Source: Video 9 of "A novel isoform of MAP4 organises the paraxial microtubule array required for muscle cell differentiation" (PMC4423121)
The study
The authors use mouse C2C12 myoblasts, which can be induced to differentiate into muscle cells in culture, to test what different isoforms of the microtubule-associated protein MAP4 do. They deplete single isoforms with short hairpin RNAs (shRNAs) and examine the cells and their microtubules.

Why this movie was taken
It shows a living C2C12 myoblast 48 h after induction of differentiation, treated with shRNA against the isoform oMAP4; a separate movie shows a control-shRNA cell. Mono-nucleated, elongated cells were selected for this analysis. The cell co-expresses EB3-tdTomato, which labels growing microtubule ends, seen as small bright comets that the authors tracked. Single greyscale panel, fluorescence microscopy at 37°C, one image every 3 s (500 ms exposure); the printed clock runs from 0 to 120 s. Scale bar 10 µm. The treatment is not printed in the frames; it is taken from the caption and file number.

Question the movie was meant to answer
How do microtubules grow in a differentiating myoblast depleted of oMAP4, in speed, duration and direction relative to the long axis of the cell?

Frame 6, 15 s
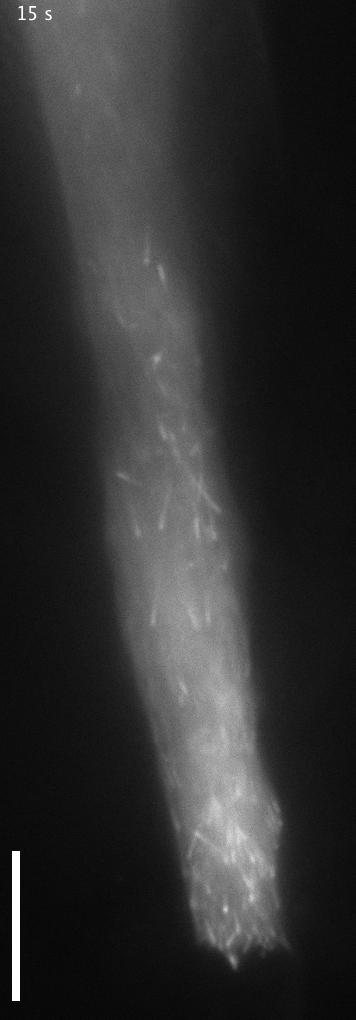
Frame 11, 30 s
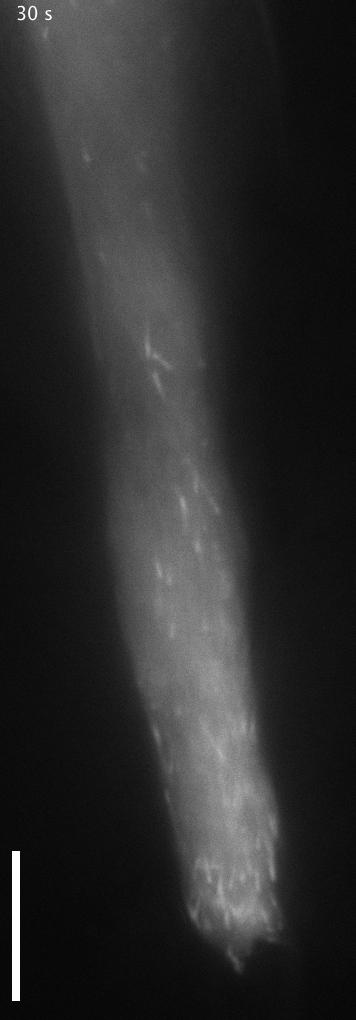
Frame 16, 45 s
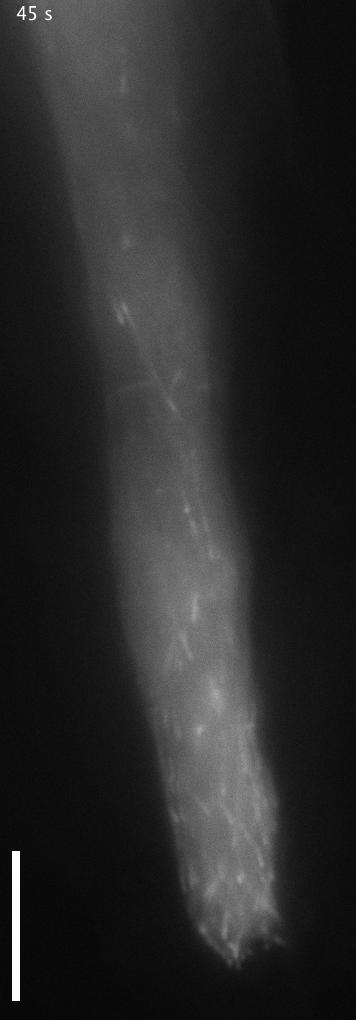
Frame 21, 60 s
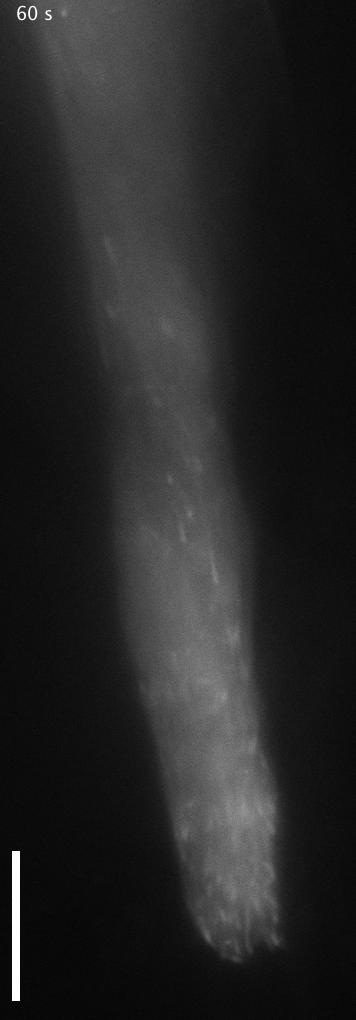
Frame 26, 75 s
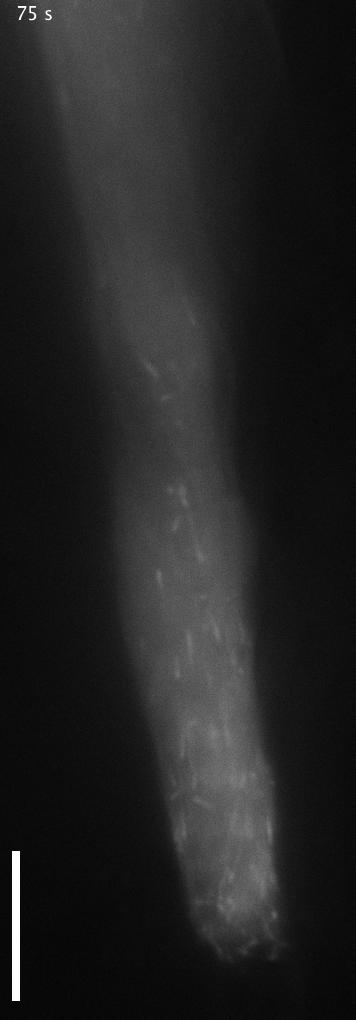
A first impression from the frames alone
One mid-shaft spot repeatedly sends steep microtubules to the same edge. Seen: three EB3 ends leave nearly the same place almost perpendicular to the long axis (about 9-18, 45-54 and 75-87 s). All head for the same lateral edge and fade there. A short transverse streak in this area at 96-99 s may be a fourth. Randomly escaping axial microtubules should not choose the same origin and side each time. Inference: the spot is a non-centrosomal nucleation site (a Golgi element, or branching from a lattice), or one microtubule there is rescued repeatedly and regrows along its own track. Repeated rescue would explain the shared path with a single polymer. If the site also exists in control cells, oMAP4 loss may fail to redirect its output rather than create it.

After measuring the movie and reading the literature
One spot in a muscle-precursor cell repeatedly launches microtubules
In one muscle-precursor cell lacking oMAP4, three crosswise microtubule tips set out within two minutes from nearly the same point and headed for the same cell edge along different lines; this may be a small local launching site of a kind already mentioned in muscle cells, but what the site is was not tested.

What could not be tested comes first: there is no nucleation or Golgi marker, no labelled tubulin and no second depleted EB3 movie, so the cause is open and the claim concerns three events in one cell.

A differentiating myoblast normally packs its microtubules along its length; oMAP4 helps to hold them there. In this oMAP4-depleted cell the first reader noticed crosswise ends leaving one place in the shaft. The pixels support that. Three EB3 comets appear at 6, 45 and 75 s, cross the comet-poor left strip at 0.22-0.24 µm/s and fade near the left edge. A brief fourth spot at 36-39 s starts there but is lost. The proposed 96-99 s event is ambiguous.

The cell body moves about 1 µm to the right. Once this is removed, the three origins lie within 0.37 µm. The paths differ: the first tilts rootward, the others tipward, yet straight fits converge on one point. That fan argues against one microtubule regrowing on its own track, unless it swung by more than 50°; the last two paths are close enough that rescue remains possible for them. An axial comet also starts at the spot after the second event.

Several measurements weaken the case. The third event's starting spot stays put for one interval, so its origin is the least sure. Random sets of 6-12 origins rarely give such a triple (P at most 0.008 at 8 px), but counting about 20 steep detections gives 0.029, or 0.21 within 1 µm, and the test is post hoc. Total births at the spot are within the shaft's range, and steep ends also leave the waist. The shared side is explained simply by the spot lying on the left flank of the comet stream (inference).

The best reading, at about 0.55, is a small acentrosomal source of unknown nature. Dependence on oMAP4 is untested: the control movie has one convincing steep shaft end, so its lack of a repeat means little.

The paper plots this cell's tracks in Figure 3I, where undated crosswise lines bunch on this spot; the passages read do not discuss it. Recurrent sources are known: Zaal and colleagues reported cytosolic spots in C2 muscle cells that repeatedly produce EB3 puncta and suggested centrosomal remnants. Adult fibres nucleate microtubules from static Golgi elements. The finding is real but a further example of a known kind. A link to the disorder after oMAP4 loss would be new, and needs markers and many cells.

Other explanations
1) Chance coincidence among steep ends common after oMAP4 loss: about 0.2. For: steep ends also leave the waist 6-8 µm away; axial-only P up to 0.11; two-dimensional P 0.029-0.21 in the least favourable settings; post hoc. Against: P <=0.008 at 8 px for 6-12 events.
2) Repeated rescue of one microtubule along its own track: about 0.1. For: similar speed, common base; E2 and E3 differ by only about 9°, so rescue of that pair remains possible. Against: E1 differs from E2 by 54° and from E3 by 63°, so the polymer would have to pivot. EB3 alone cannot show a shaft: untested directly.
3) Focus/visibility window, or microtubules from deeper surfacing at the edge of the comet stream: about 0.1. For: widefield, thick cell; E1's first spot is slightly broader (7 px, later 5-6). Against: width barely changes and back-extrapolated lines converge. No z-stack, so not excluded.
4) Drift, bleaching, duplicated frames: excluded as a cause. Remaining 0.05: other.

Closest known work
Nearest, opened: PMC3246457 (Zaal 2011): in C2 muscle cells with EB3-GFP, 'some cytosolic spots repeatedly produce EB3 puncta', read as probable centrosomal remnants. Same: marker type, muscle line, recurrent cytosolic origin. Left as new: one instance in a mononucleated oMAP4-depleted cell, with crosswise output to one side and measured angles.
PMC6759837 (2019, opened): static Golgi elements in adult fibres nucleate EB3-marked microtubules, mostly transverse and longitudinal; a kymograph shows successive microtubules along one line. Different: adult fibre, dystrophin context.
PMC3812964 (2013): attempted, not in the open collection; known here only through the 2019 paper.
PMC4639703 (opened): review of Golgi nucleation hot spots.
PMC11513531 (opened): MAP4 isoform loss changes fibre microtubule orientation; passages read show no comet origins.
PMC3260198, PMC7280784 (abstracts only): GTP islands and CLASP repair promote rescue, the basis for the rescue rival.

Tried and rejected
Automatic linking of steep tracks: misjoins dense comets (control 'steep' tracks at 0.44-0.46 µm/s, and it recovers E1 and E3 but not E2); its raw shaft counts were 12 of 118 (depleted) v 13 of 215 (control), and its maximum birth count was higher in control (10 v 6), neither relied on. Steep blob fraction, 4.9% depleted v 1.3% control: mostly tip and wide-root contributions, one cell each. Single shared path: rejected for E1 by slope. Fourth event at 96-99 s: ambiguous. Spot occupancy (16 of 41 frames, v 11 and 2 at two comparison spots): includes passing comets, not decisive.

